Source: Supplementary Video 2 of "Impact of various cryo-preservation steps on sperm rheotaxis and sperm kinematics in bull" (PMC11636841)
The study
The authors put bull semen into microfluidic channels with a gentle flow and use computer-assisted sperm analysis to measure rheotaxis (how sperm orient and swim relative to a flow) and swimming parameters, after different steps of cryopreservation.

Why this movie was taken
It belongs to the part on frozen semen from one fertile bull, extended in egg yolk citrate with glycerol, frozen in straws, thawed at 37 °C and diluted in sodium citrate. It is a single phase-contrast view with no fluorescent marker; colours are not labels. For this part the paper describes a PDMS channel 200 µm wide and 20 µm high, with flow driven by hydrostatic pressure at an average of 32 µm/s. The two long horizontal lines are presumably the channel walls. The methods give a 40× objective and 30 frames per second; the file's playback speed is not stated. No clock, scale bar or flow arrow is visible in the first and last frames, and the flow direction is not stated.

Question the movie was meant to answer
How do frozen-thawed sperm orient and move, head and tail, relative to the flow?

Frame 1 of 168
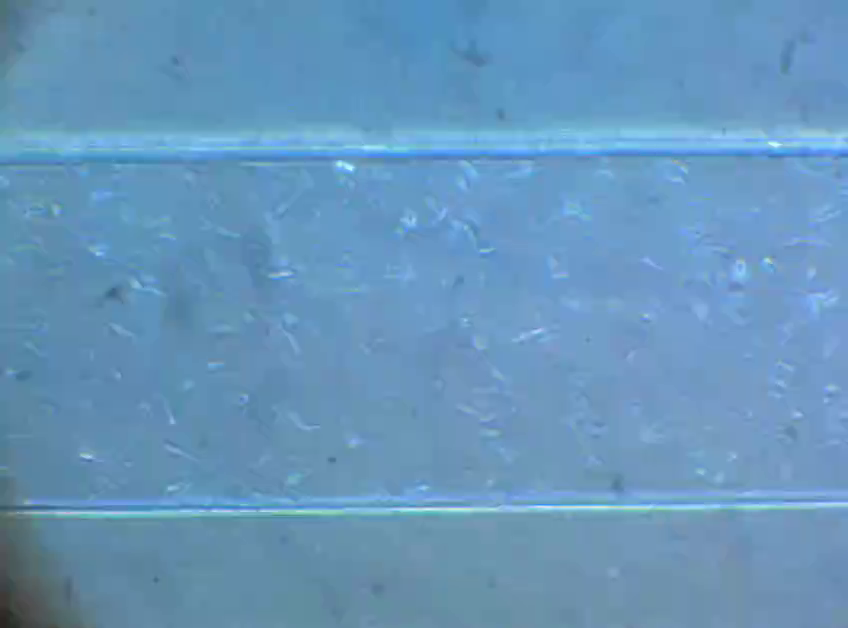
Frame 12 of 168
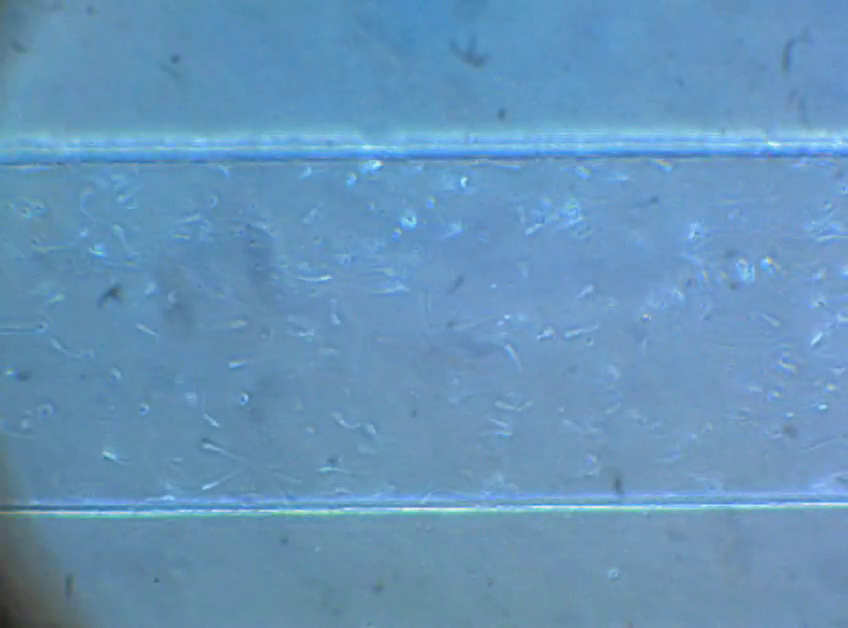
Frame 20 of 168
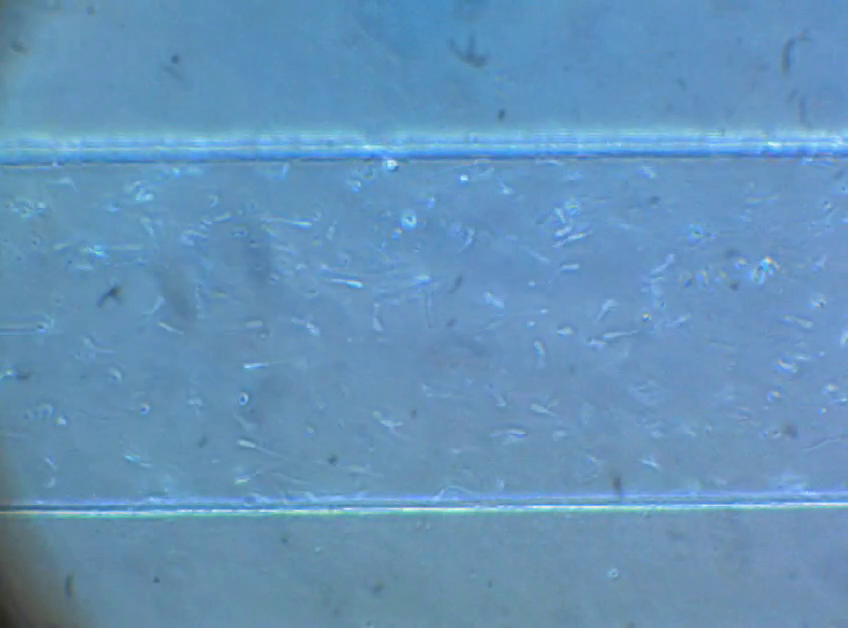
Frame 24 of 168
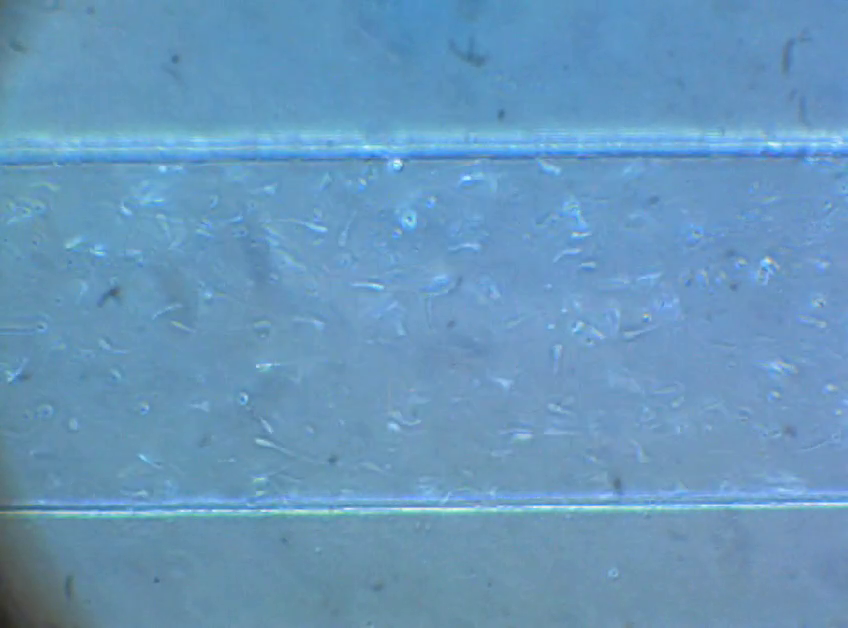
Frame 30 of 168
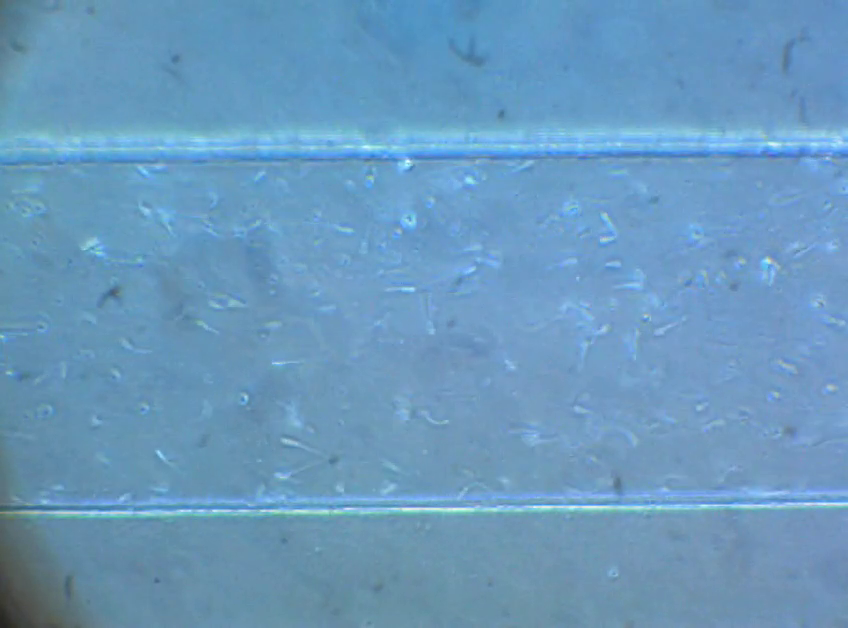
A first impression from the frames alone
Side walls act as upstream lanes that persist after the flow roughly doubles. Seen: near the walls most moving sperm go against the drift (27 of 32 moving tracks within 10 µm of a wall, against about 30 of 320 more than 20 µm away). Wall swimmers keep gaining 20-49 µm per interval after mid-channel drift rises from about 60-70 to 105-120 µm/s at assumed real time. Known: fluid is slow at walls, swimmers accumulate there, and shear favours facing upstream. Inference: shelter in a corner uncouples these cells from the bulk flow, so an average flow speed poorly describes what they experience. Wall-following alone would not predict so few cells going downstream along the walls.

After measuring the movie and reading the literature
Sperm travel upstream along slow channel walls
In two movies most tracked beating bull sperm within about 10 µm of a side wall moved against the flow (48 of 63 and 50 of 74) while most in mid-channel were carried downstream, as already described for bull sperm; whether this survives a rise in flow is not settled, because the two movies disagree.

First, what is missing or adverse. There is no still, reversed-flow or normal-sperm movie, and cell depth is unseen, so the cause of the wall bias is untested. The claim that upstream lanes persist as flow rises held in Video 2 but not in Video 1, where the upstream share of beating wall fragments fell from 23/28 to 21/38.

The wall bias itself is real. In Video 2, 69 of 102 moving track fragments within 10 µm of a side wall went upstream, against 51 of 410 beyond 20 µm. Both walls show it (35/51 and 34/51), and a separate line scan gives about three upstream lines for each downstream one. Downstream wall-followers are still easy to see. Synthetic wall cells are recovered equally in both directions. Video 1 repeats the bias (beating fragments 50/74 at the wall, 21/200 in the middle), though weakly on its bottom wall (20/39 of longer-moving fragments).

Part of the contrast is a counting effect, since many mid-channel fragments are immotile cells carried by flow. Among beating fragments in Video 2 it is 48/63 against 47/143, an odds ratio of 6.5 instead of 14.7.

Flow rises about 1.5-fold in Video 2, from a median passive drift of 64 to 105 µm/s assuming real time, not quite a doubling. Wall swimmers there keep their share (20/27, 22/28) and speed (53, 57 µm/s), but the interval on the speed change is -40 to +21 µm/s. Passive particles at the wall have window medians of only -1 to 18 µm/s, so a proportional rise would go unnoticed. Unchanged speed is what slow wall fluid predicts; it does not show uncoupling. The upstream zone also narrows in faster flow: 10-15 µm from a wall, 12/14 beating fragments go upstream in Video 2 but 4/22 in Video 1.

The best reading is ordinary: sperm follow walls, shear favours facing upstream, and slow fluid lets them advance, while mid-channel cells lag the drift but are swept. The speeds are seen; facing direction and mechanism are inferred, because head and tail were not resolved.

The source paper gives only channel-wide percentages and kinematics; Figures 1-3 and all three supplements have no split by wall distance. The effect is published: PMC6237856 reports wall-tracking unaffected by flow from 0 to 100 µm/s in stallion sperm, and summarises 2014 bull sperm work in which wall-followers moved upstream faster than centreline cells. A review describes the same along walls and grooves. What is left is a caution that a whole-channel percentage mixes two flow environments.

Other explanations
1. Denominator artefact as sole cause (3%): explains part (odds ratio 14.7 falls to 6.5 for beating fragments) but not the rest.
2. Tracking favours upstream cells (1%): synthetic cells recovered equally both ways; line scan agrees.
3. Entry bias: wall-followers come mainly from the outlet side at the right, with no shear response (7% as main cause, more as contributor). For: no no-flow or reversal movie exists, and the visible upstream streams could be groups that entered together. Against: both walls and both movies show it.
4. Real shelter in the corner that uncouples cells from bulk flow beyond no-slip (3%). For: Video 2 share and speed unchanged (20/27 to 22/28). Against: Video 1 share fell (23/28 to 21/38); depth of cells not visible.
5. Peculiar to backward-swimming sperm (1%): untested, head not resolved at the wall, no normal-sperm movie; published wall-following in ordinary sperm argues against.

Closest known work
Nearest opened: PMC6237856 (matching passages). Its own result: frozen-thawed stallion sperm swim more at walls than mid-channel, and flow velocity from 0 to 100 µm/s had no effect on wall tracking. Its summary of El-Sherry et al. 2014 (same senior author as the source; searched, not found, not opened): bull sperm follow channel walls and move upstream faster there than on the centreline. Same: bull sperm, walls, upstream advantage. Differs: no direction counts by wall distance in the passages I read, and flow compared between runs.
PMC8225031 (opened, passages): review; sperm swim upstream near walls and in grooves modelled on the cow cervix, away from the main outflow. Its primary paper PMC4418881 could not be opened.
PMC4876399 (opened, passages): bull sperm gather in corners without flow; no upstream bias studied.
PMC7299960 (opened, passages): human sperm form lanes at channel corners.
PMC9338266 (opened, passages): chicken sperm bundles attach to side walls above 33 µm/s in a 200 x 20 µm channel.
PMC9867731 and PMC13723625 (opened, passages): sorting devices using wall-following and rheotaxis.
PMC4804285 (opened, no match for side-wall terms). PMC4031982 (abstract opening only).
Left as new: only counts by wall distance in two clips of thawed semen from one bull.

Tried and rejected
Persistence as a general result: rejected because Video 1 goes against it. Uncoupling from bulk flow: not supported. Frame drift: none. Corrupted Video 1 frames 58-59: excluded from tracking. Tracker direction bias: none found. Line-scan counts per window are noisy and include debris. Head-first or tail-first at the wall: unreadable. Same-particle acceleration near walls: 6 tracks in Video 2, 3 clearly faster later and 3 slower.

